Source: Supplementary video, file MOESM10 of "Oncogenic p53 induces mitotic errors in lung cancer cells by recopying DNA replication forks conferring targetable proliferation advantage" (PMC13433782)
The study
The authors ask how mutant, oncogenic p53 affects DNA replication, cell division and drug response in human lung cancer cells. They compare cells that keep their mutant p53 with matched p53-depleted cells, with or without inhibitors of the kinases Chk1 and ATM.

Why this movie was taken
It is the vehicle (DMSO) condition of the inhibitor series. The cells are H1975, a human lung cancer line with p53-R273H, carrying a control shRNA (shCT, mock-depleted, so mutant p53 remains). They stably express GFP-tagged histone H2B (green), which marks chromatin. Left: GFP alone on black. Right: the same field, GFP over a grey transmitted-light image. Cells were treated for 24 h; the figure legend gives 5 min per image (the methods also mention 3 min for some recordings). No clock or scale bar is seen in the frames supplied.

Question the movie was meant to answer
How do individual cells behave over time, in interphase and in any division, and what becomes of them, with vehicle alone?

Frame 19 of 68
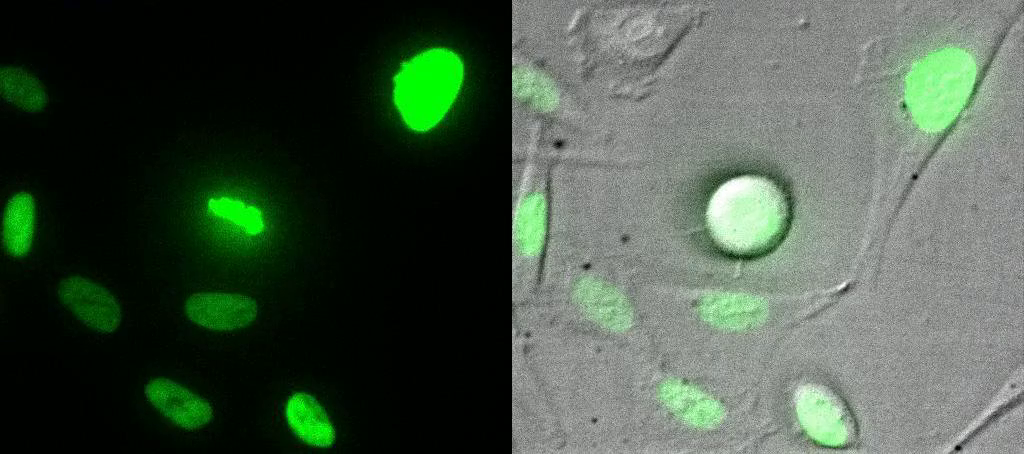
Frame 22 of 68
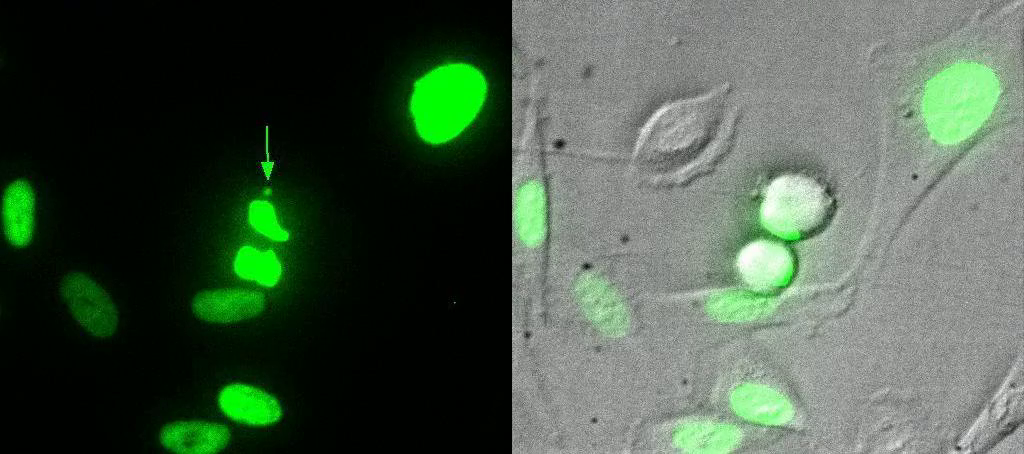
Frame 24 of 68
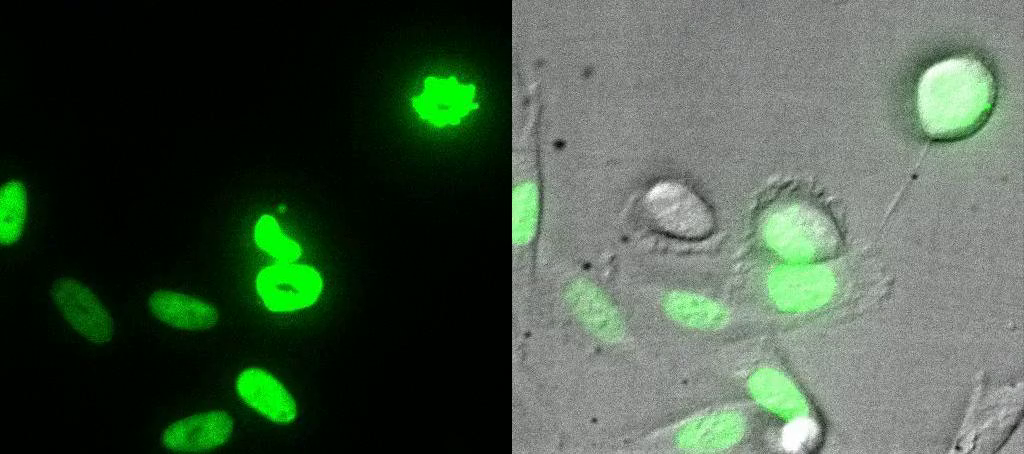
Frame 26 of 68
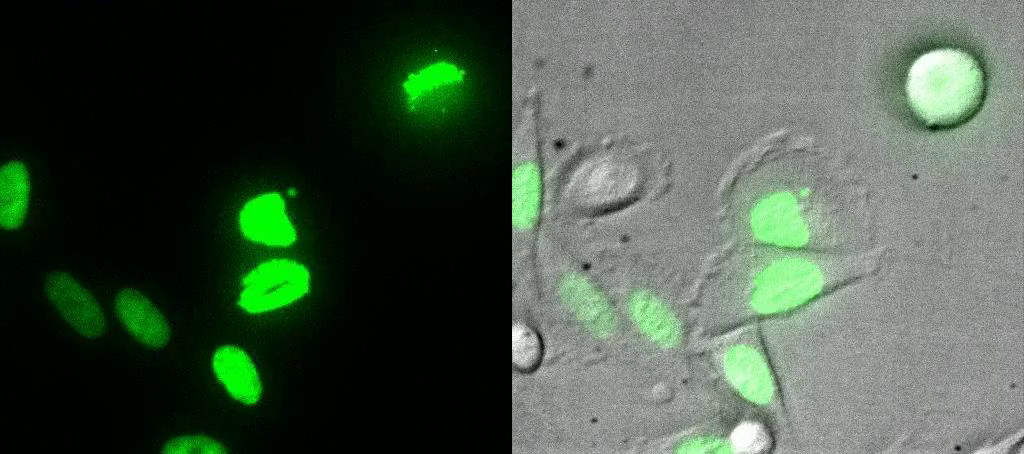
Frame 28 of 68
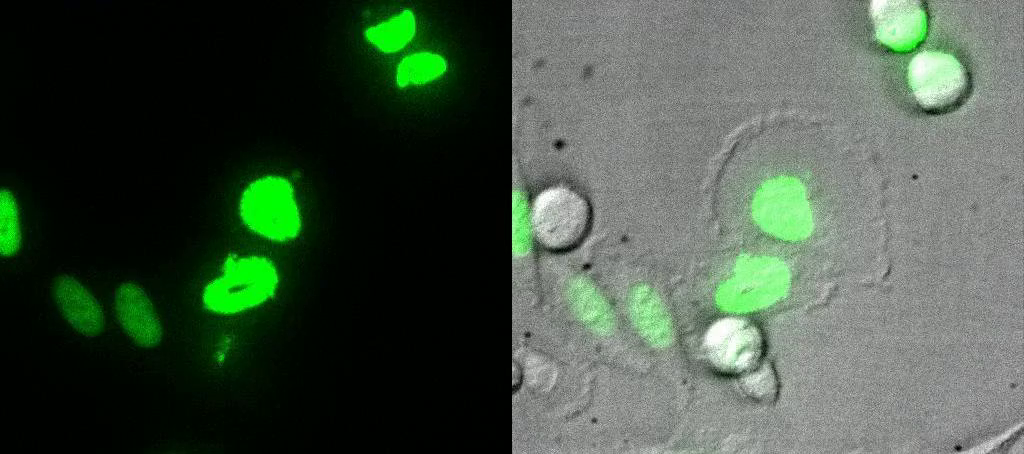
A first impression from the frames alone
Mitotic cell size and plate length suggest the two bright cells carry more DNA, whatever their reporter level. Seen: both bright cells round into spheres clearly wider than the other mitotic cells (roughly 1.4 times the diameter by eye against the dim cell at 58), and their plates look longer. Cell diameter comes from the transmitted-light image, so GFP saturation cannot explain it. Known: cell volume generally scales with ploidy. Inference: these may be near-doubled cells, plausible sisters or products of an earlier failed division, that still divide in two. Their errors could reflect genome doubling instead of replication stress, mixing two routes within one control.

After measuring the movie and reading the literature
Showcase cells with division errors are unusually large
In this movie two of six glowing dividing lung cancer cells, apparently the two the paper pictures as its vehicle-treated mutant-p53 examples, are about 1.4 times wider than the other four; extra DNA is plausible but was not measured.

Not tested, and not testable in these files: DNA content, centrosome number and error rate by cell size. Tested and not supported: that large size sets the error-prone cells apart. The authors' arrows mark 2 of 2 large cells but also 2 of 4 small ones (a check and supplied frames).

What holds is the size difference. In transmitted light the two bright cells round up to 75-79 px, while the four other labelled mitotic cells measure 52-56 px. Three of those four also reach display saturation, so brightness does not create the measured diameter. All four daughters of the large cells measure 51-61 px, about the width of an undivided small cell; seven well-fitted small-cell daughters measure 33-40 px. One daughter nucleus of a large cell is about three times the area of two small-cell daughters at similar age, with some saturation bias.

Plate length is weaker. The large cells' plates measure 62-66 px against 45-54 px, but are clipped. Brightening and clipping a dim plate lengthens it, and brighter small-cell plates merge with their haze.

More DNA is the likelier reading, at about 55%. Doubling alone predicts a 1.26-fold diameter, less than 1.4, so the cells may be more than doubled, overgrown, or a different bright clone. Published plates are 19% wider in tetraploid RPE1 cells, compatible with but not proved by these data. Both large cells are also the brightest, so reporter level and size are not separated biologically. Nobody saw these cells born, so sisterhood and a failed earlier division are guesses. Genome doubling and replication stress are linked in the literature, so they are not clean alternatives.

There is no independent repeat. Seven mitotic cells from the ATM-inhibitor and p53-depleted DMSO movies span 57-68 px on uncalibrated scales, with no separate large class. The 'H1975 shCT' movie is not a replicate: eight of eight frames tested match this movie, cropped, at one offset.

By eye, the shCT series in Fig 5B is one large cell and the DMSO series in Fig 7A is the other, although the printed times do not fit even frame spacing. The passages and legends read do not discuss their size or ploidy; the images inside the supplement were not viewed.

The conclusion covers six labelled divisions in one field: two cells were clearly larger, and they seem to be the illustrated ones. That is a fair caution about representative cells, within known ploidy biology. Measuring DNA content and centrosomes by mitotic diameter in every condition would settle it.

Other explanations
1. Large cells with ordinary DNA content (overgrowth or long G2): about 30%. For: volume exceeds the doubling expectation; plate excess is small. Against: one daughter nucleus of A is about 3 times the area of D's daughters at similar age.
2. A different or differently transduced clone that is large and bright: about 10%; could also be polyploid. For: both large cells are the brightest. Against: nothing decisive.
3. Focus or optics: about 5%. Against: same field, several frames, and daughters keep the difference.
4. Bright reporter inflates the measurement: rejected for diameter (transmitted light; C, D and E reach 255 grey levels at 52-56 px, F is dim at 52), not rejected for plate length and only partly for nuclear area. A biological effect of high H2B-GFP on size or segregation is untested.

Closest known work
Nearest, opened (passages): PMC13661270. Plate width rises with ploidy in RPE1, HCT116-derived and organoid cells and follows nuclear and cell area; RPE1 plates were 19% wider in tetraploids and 29% in hypooctaploids. Same: bigger cells and nuclei are a recognised ploidy proxy. Differs: ploidy was verified there, not here; not H1975 or p53. Left as new: only the size measurement in 2 of 6 labelled cells here, and that these appear to be the paper's illustrated cells.
Opened (passages): PMC9959281, review: doubling leads to replication stress, bridges and lagging chromosomes; no H1975 size data.
Abstract openings only: PMC8986533 (DNA damage in the first S phase after doubling); PMC7619399 (cyclin E replication stress drives doubling); PMC2131784 (Chk1 inhibition kills tetraploid colon cancer cells); PMC12363921 (preprint of the source).

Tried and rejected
Plate length as decisive ploidy measure (saturation and haze). Mitotic duration: about 3-4 frames for A, B and 1-3 for C-F by eye, but B and C both take about 3, and the frame interval is uncertain. Integrated GFP as DNA content: saturated and expression-dependent. Cross-movie absolute size: uncalibrated. Failed fits discarded: A and its daughters in a check (26 px, wrong seeds, remeasured in a check for daughters; A itself), one E daughter (27), GFP-negative cell at frame 29 (26) and a poor edge fit at frame 24 (54). Claim that large cells make more errors: dropped.

